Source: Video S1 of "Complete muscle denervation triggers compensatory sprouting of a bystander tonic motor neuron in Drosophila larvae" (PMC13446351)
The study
In Drosophila larvae, the authors genetically ablate or silence identified motor neurons that supply the dorsal-longitudinal (DL) body-wall muscles (1, 2, 9 and 10), and test how a spared neighbouring motor neuron, MN1, and the muscles respond.

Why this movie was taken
It is the control for muscle calcium imaging in intact, forward-crawling third-instar larvae. The larva carries LexA drivers for the DL motor neurons (CQ, 27E09 and 94G06) and LexAop-GtACR1, a light-gated chloride channel used for silencing, but was not fed the cofactor ATR (ATR-), so it serves as the unsilenced control. Muscles express the calcium sensor GCaMP6f under the 44H10 muscle enhancer (brighter when calcium rises; shown in a blue-purple colour scale whose range is not given). Single view of body-wall muscles, 5x objective, larva held under a coverslip on agarose. In the matching figure stills, posterior is right and anterior left. A text card opens the movie. Frame interval and scale-bar length are not stated.

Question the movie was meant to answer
Does calcium signal change in the body-wall muscles during crawling in a control larva, and if so, where and when?

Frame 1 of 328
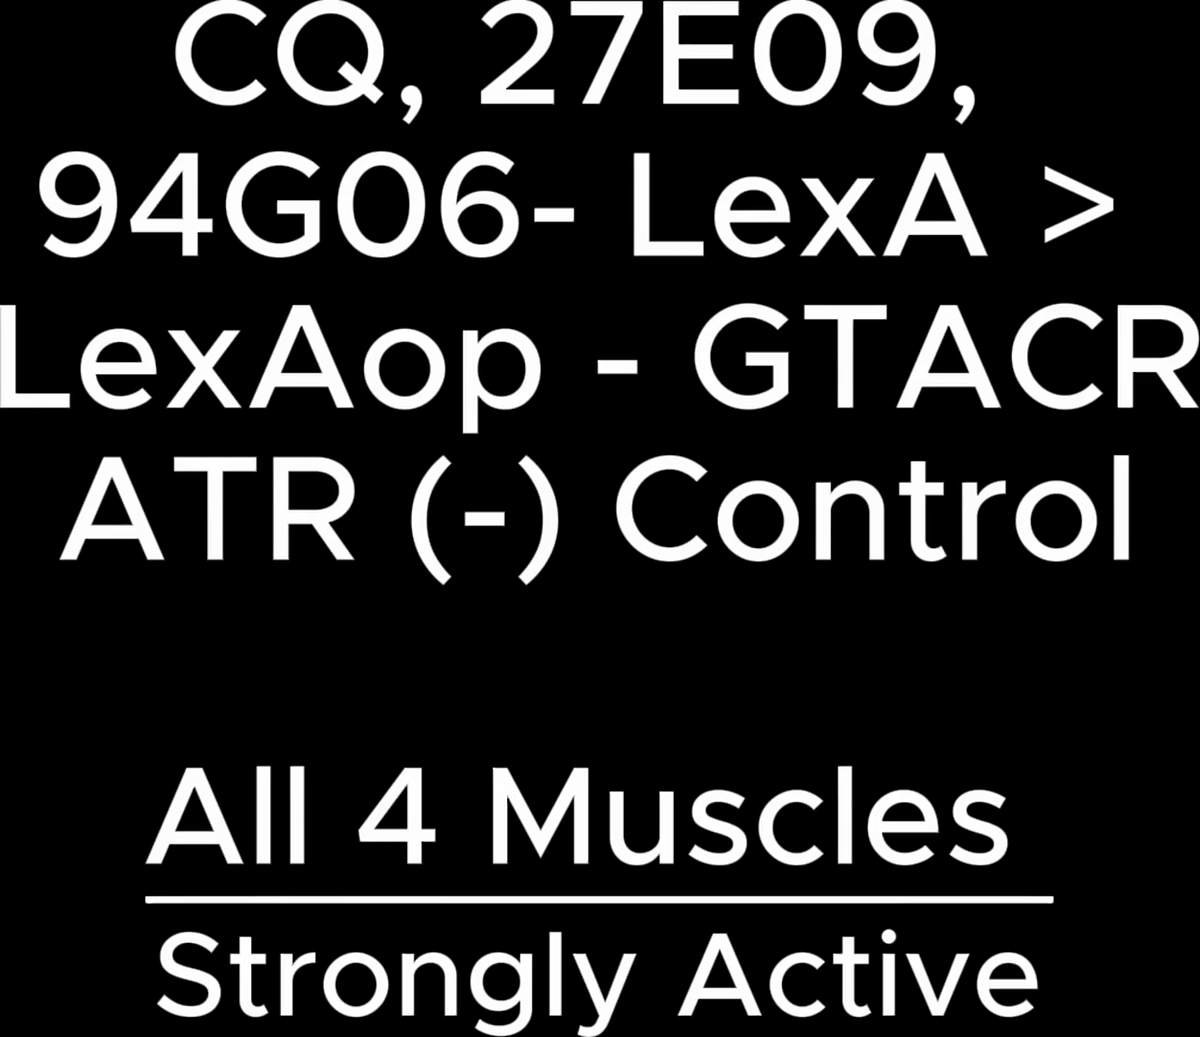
The system is the crawling motor circuit of a third-instar Drosophila larva. Each abdominal hemisegment carries a repeated set of single-fibre body-wall muscles, including the dorsal-longitudinal muscles 1, 2, 9 and 10, which shorten the segment. From other work, motor neurons in the ventral nerve cord release glutamate onto these fibres, the depolarised membrane admits calcium through voltage-gated channels, and this calcium drives contraction. In forward crawling, a wave of activity passes segment by segment from tail to head. GCaMP6f in the muscles should therefore brighten as each segment is recruited and dim as it relaxes, although shortening also packs the sensor more densely and can add to the brightness.

GtACR1 needs all-trans retinal to gate chloride in light. Without fed ATR, the DL motor neurons should be left largely able to fire, so this larva sets the normal pattern against which silencing is judged.

No muscle is visible yet: the frame is a title card giving the genotype and the ATR(-) condition. Its line "All 4 Muscles Strongly Active" is the authors' conclusion, presumably about muscles 1, 2, 9 and 10, and the frames to come must show whether calcium rises in each fibre and in what order.

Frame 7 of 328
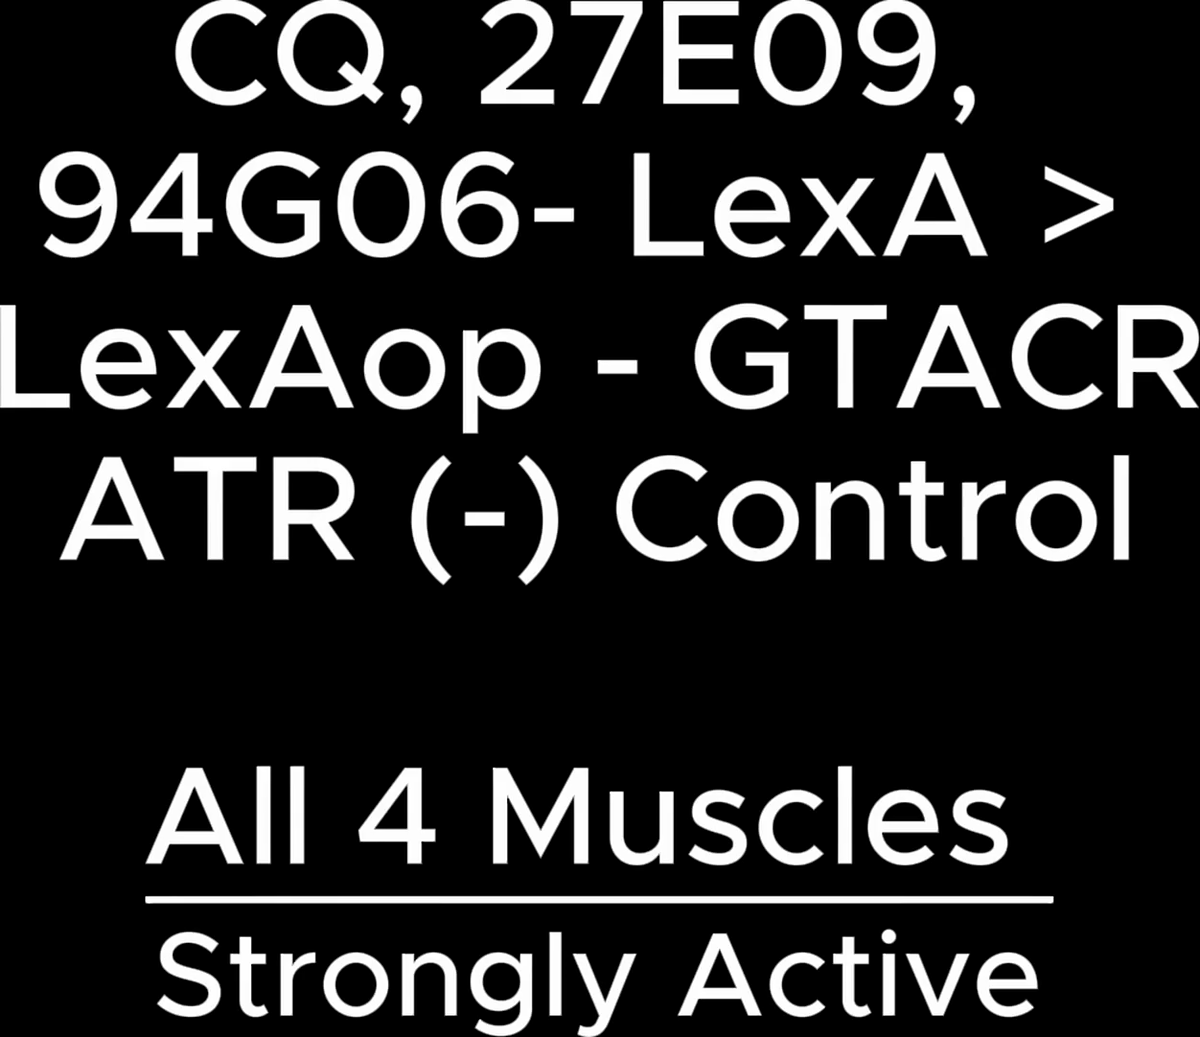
The larva's muscles are still out of view: the title card has simply stayed on screen, so these frames carry no information about calcium, contraction or motor neuron firing. The resting GCaMP6f level in the DL muscles, and the segment at which any crawling wave first appears, both remain unknown. The claim that all four muscles are strongly active therefore still has to be tested against the recording itself.

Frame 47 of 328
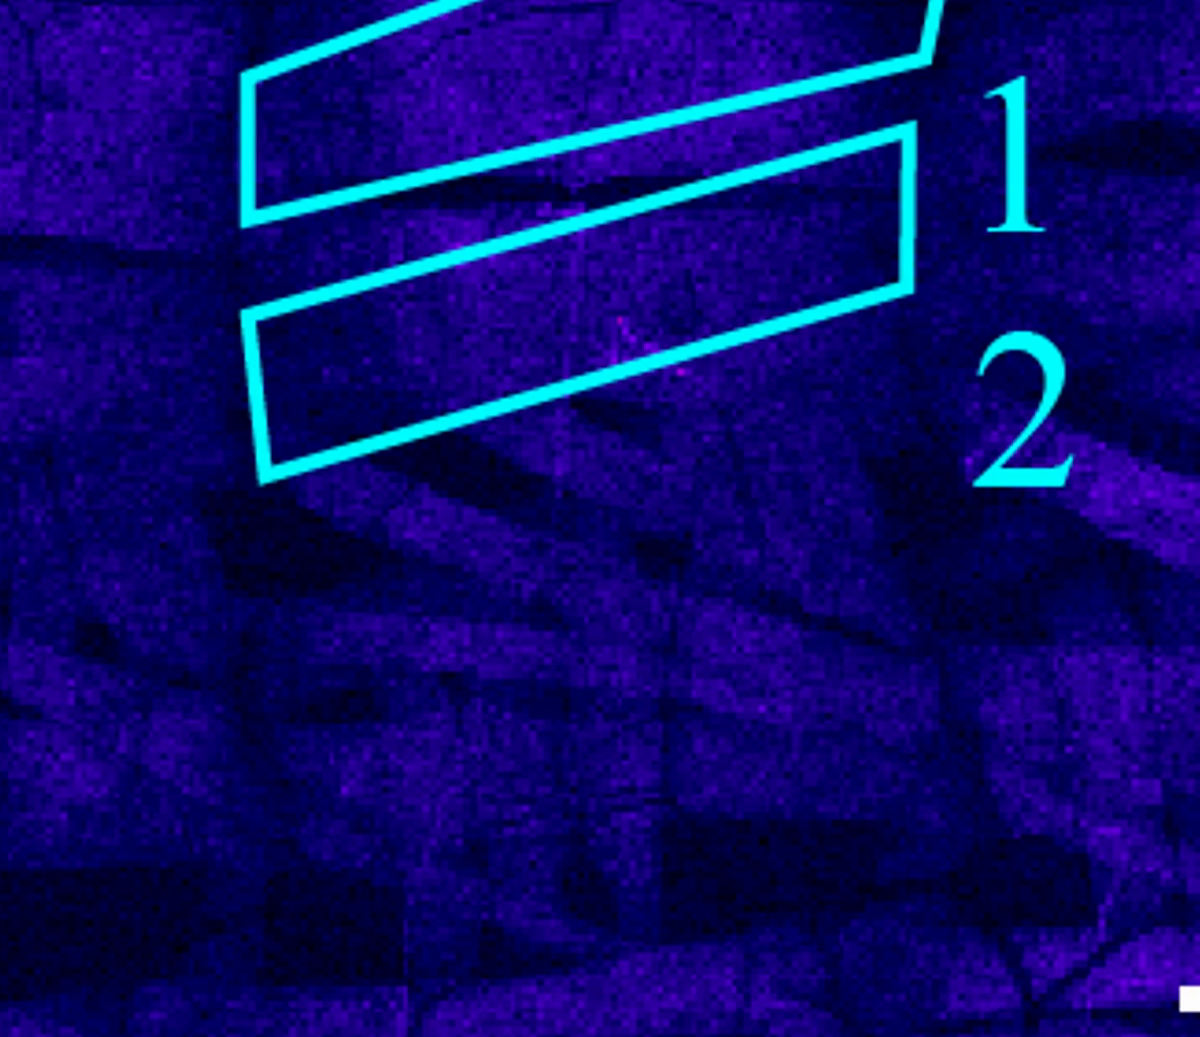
The body-wall muscles are now in view, and they look close to rest. The outlined muscles 1 and 2 span most of the segment as long, extended fibres, with GCaMP6f low and only mildly uneven, so calcium is probably near baseline and the crawling wave is not strongly engaging this segment. Some resting signal is expected, because the sensor fluoresces weakly at low calcium, so this dim level is the reference for later rises.

A few brighter specks sit along the ventral edge of muscle 2. They could be local calcium entry at postsynaptic sites where the motor axon contacts the fibre, but they are near the noise and need to recur. An oblique fibre in the neighbouring segment, posterior if the orientation matches the figure, is somewhat brighter. That could be early recruitment or just more sensor or a better focal plane, which one frame cannot separate. Muscles 9 and 10 are not marked here, so their activity remains untested.

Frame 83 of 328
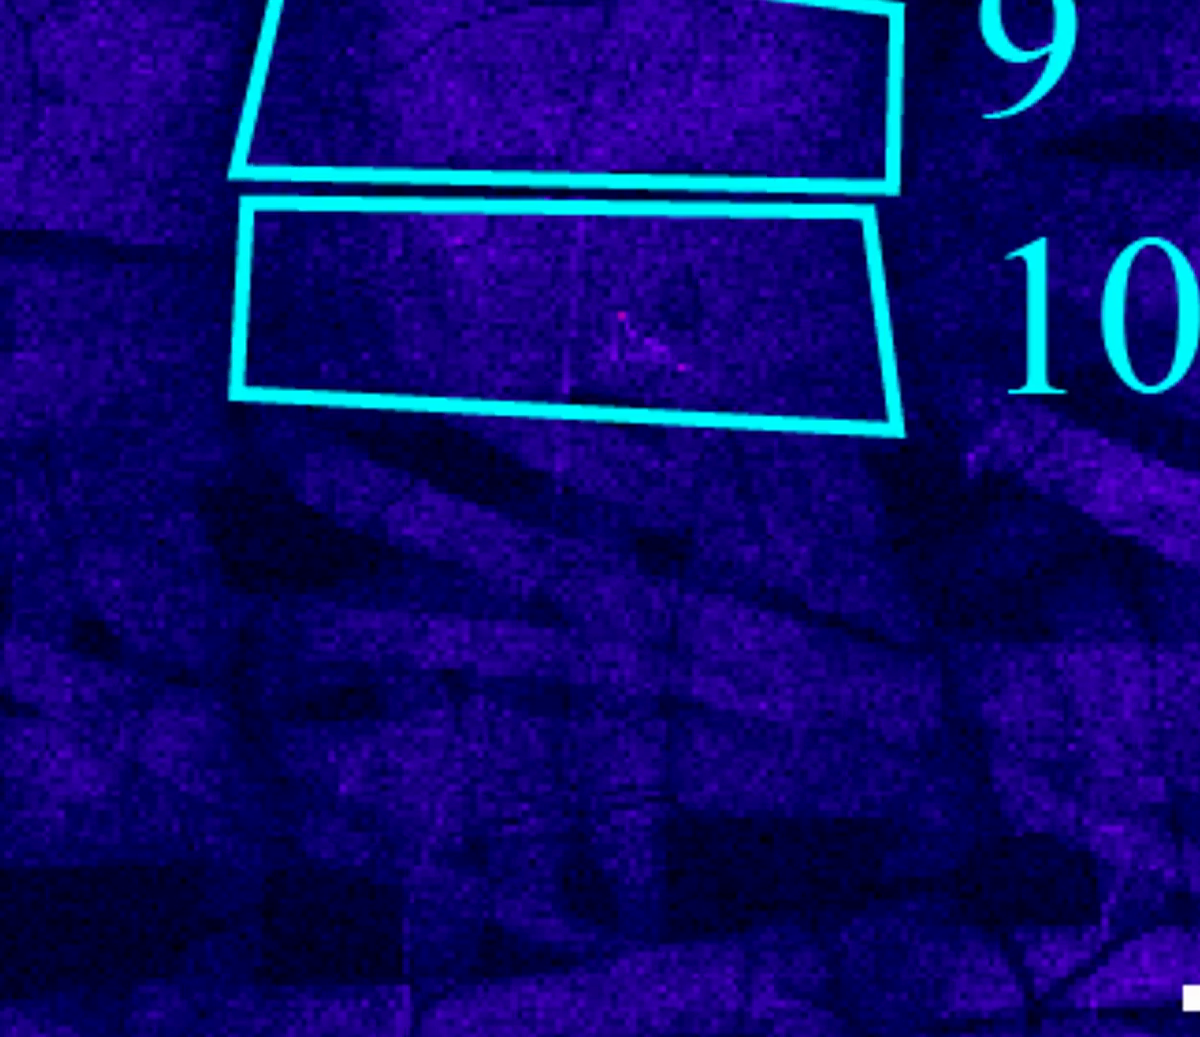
The muscles show no new activity: GCaMP6f keeps the same pattern throughout, with no shortening, so no crawling wave has yet reached these fibres. The recording appears to be held on a single moment while the outlines switch from muscles 1 and 2 to 9 and 10, so this stillness does not measure how long the muscle rests.

The new outlines show how the dorsal-longitudinal group is built. Muscles 9 and 10 span the same segment but run at a different angle, and their outlines overlap those of 1 and 2, consistent with fibres stacked at different depths. Fibres crossing at different angles probably spread the pull on the body wall as the segment shortens. The overlap also means out-of-focus calcium signal from one fibre may add to its neighbour's.

The specks I placed along muscle 2 fall well inside muscle 10's outline, so they could belong to either fibre, and their persistence in a held image does not show that they recur.

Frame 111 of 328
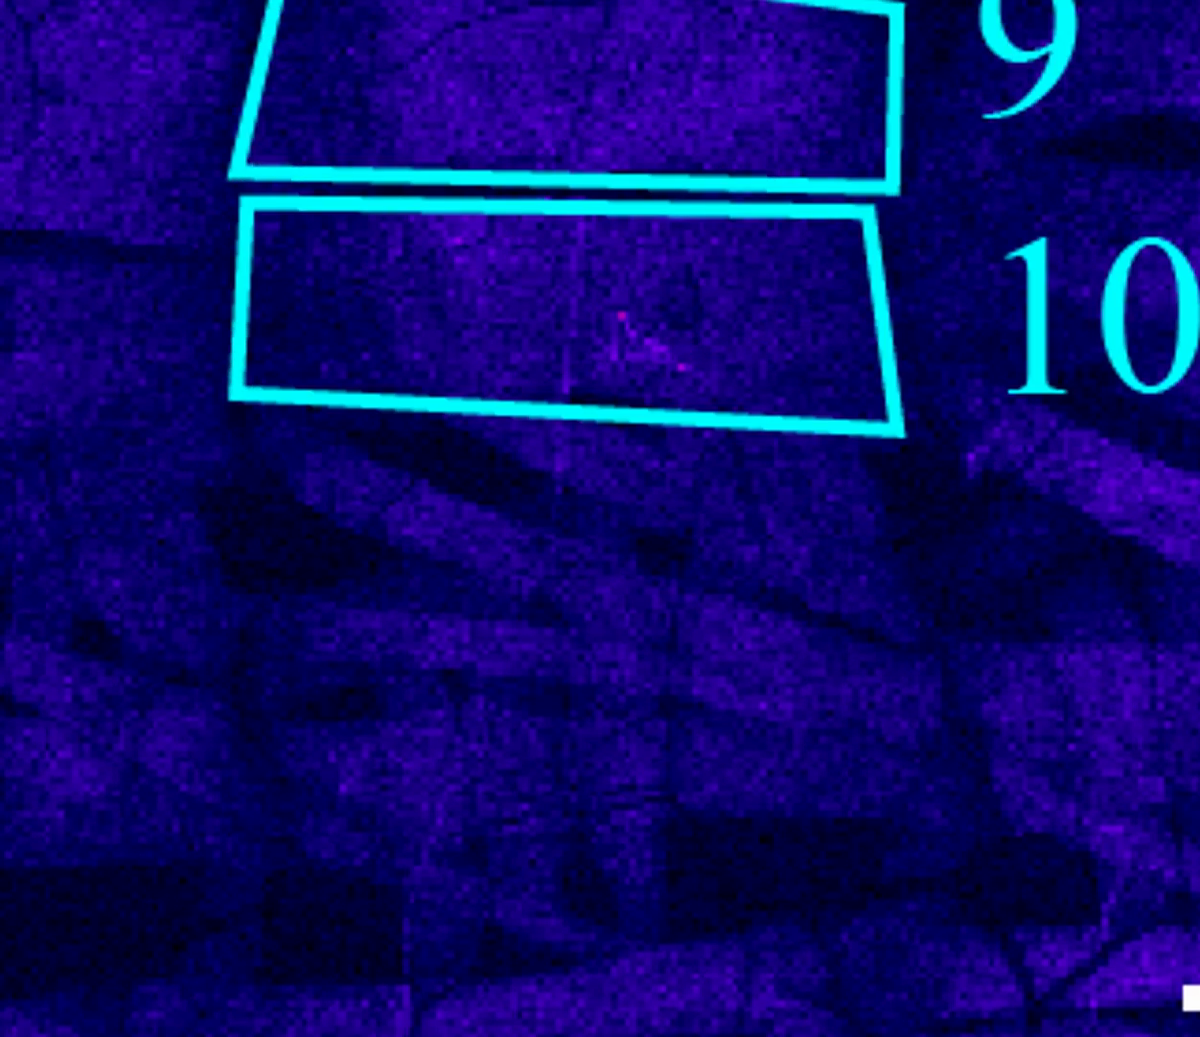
The dorsal-longitudinal muscles show no new calcium rise or shortening. Even the fine grain of the GCaMP6f signal stays the same, so the recording is still held on one moment, and this stretch says nothing about how long the fibres rest or whether the motor neurons are firing.

The held moment does give a starting point for muscles 9 and 10. Both are dim and lie side by side at full extension, with muscle 9 slightly brighter through its middle than toward its anterior end, if the orientation matches the figure. That gradient could reflect fibre thickness, sensor amount or focus as easily as calcium, so it is not evidence that muscle 9 is recruited first. When the recording resumes, a real crawling wave should brighten these fibres well above this level as the segment shortens.

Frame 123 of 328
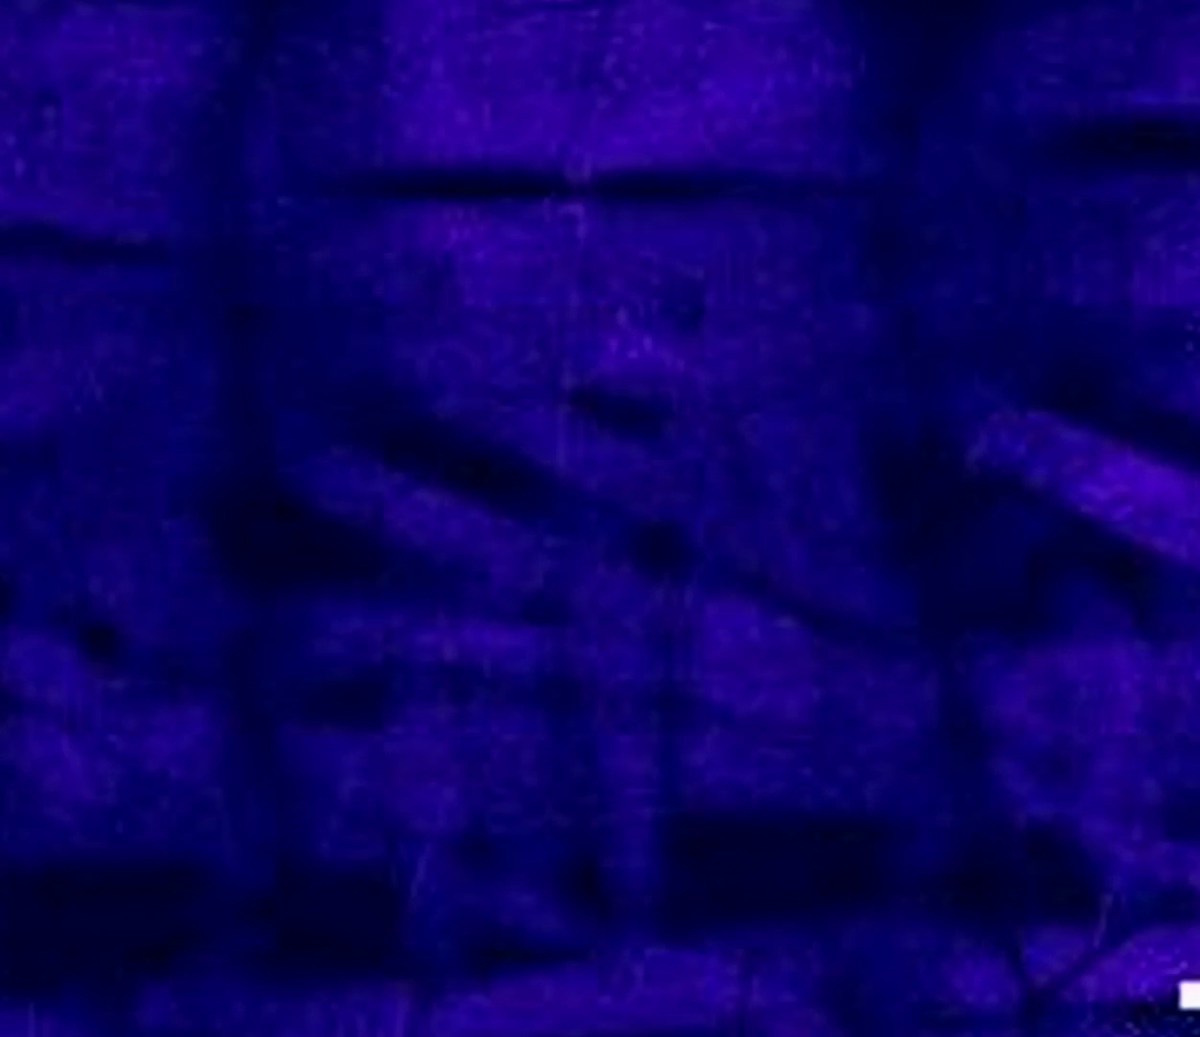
The dorsal-longitudinal muscles are still relaxed. With the outlines gone and the fine grain now changing, the recording seems to be running again, yet muscles 9 and 10 keep their full length between the same segment borders and GCaMP6f shows no clear rise. The slight evening-out of the signal matches a smoother image rather than calcium entry. The crawling wave has therefore not reached this segment, and its motor neurons are probably not yet driving these fibres strongly.

A dark cleft, previously hidden by the outlines, separates muscles 9 and 10 along much of their length. Each is a single fibre with its own membrane, so calcium could rise in one before the other.

The specks remain in muscle 10, though fainter, which makes pure noise less likely. A fixed spot could be a synaptic contact or locally concentrated sensor; only brief, repeated flashes would point to local calcium entry. The oblique fibre in the neighbouring segment also stays steadily brighter, which weakens the idea of early recruitment.

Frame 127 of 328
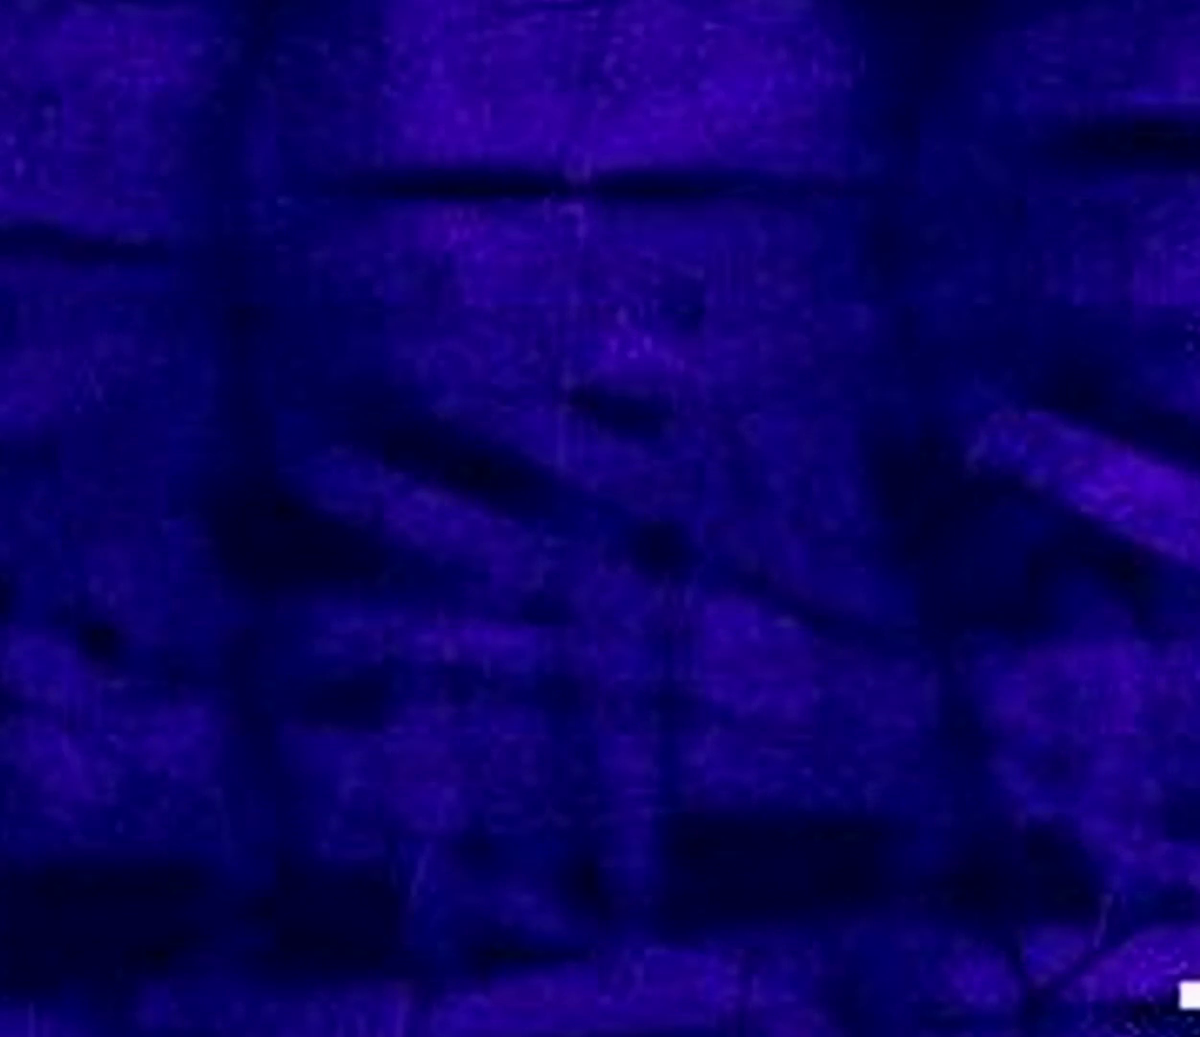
The dorsal-longitudinal muscles show no calcium rise and no shortening, but this stretch adds no new look at them. The segment borders, the cleft between muscles 9 and 10, the brighter oblique fibre in the neighbouring segment and even the fine grain of the GCaMP6f signal all match, because a single camera image is being repeated.

The recording itself had already resumed with the previous image, so the repeat probably means only that the camera ran slower than the movie plays. Such a short repeat says nothing about whether the motor neurons are silent, and the unchanged specks in muscle 10 are not a second sighting of them. The dim, extended state remains the baseline for judging the crawling wave.

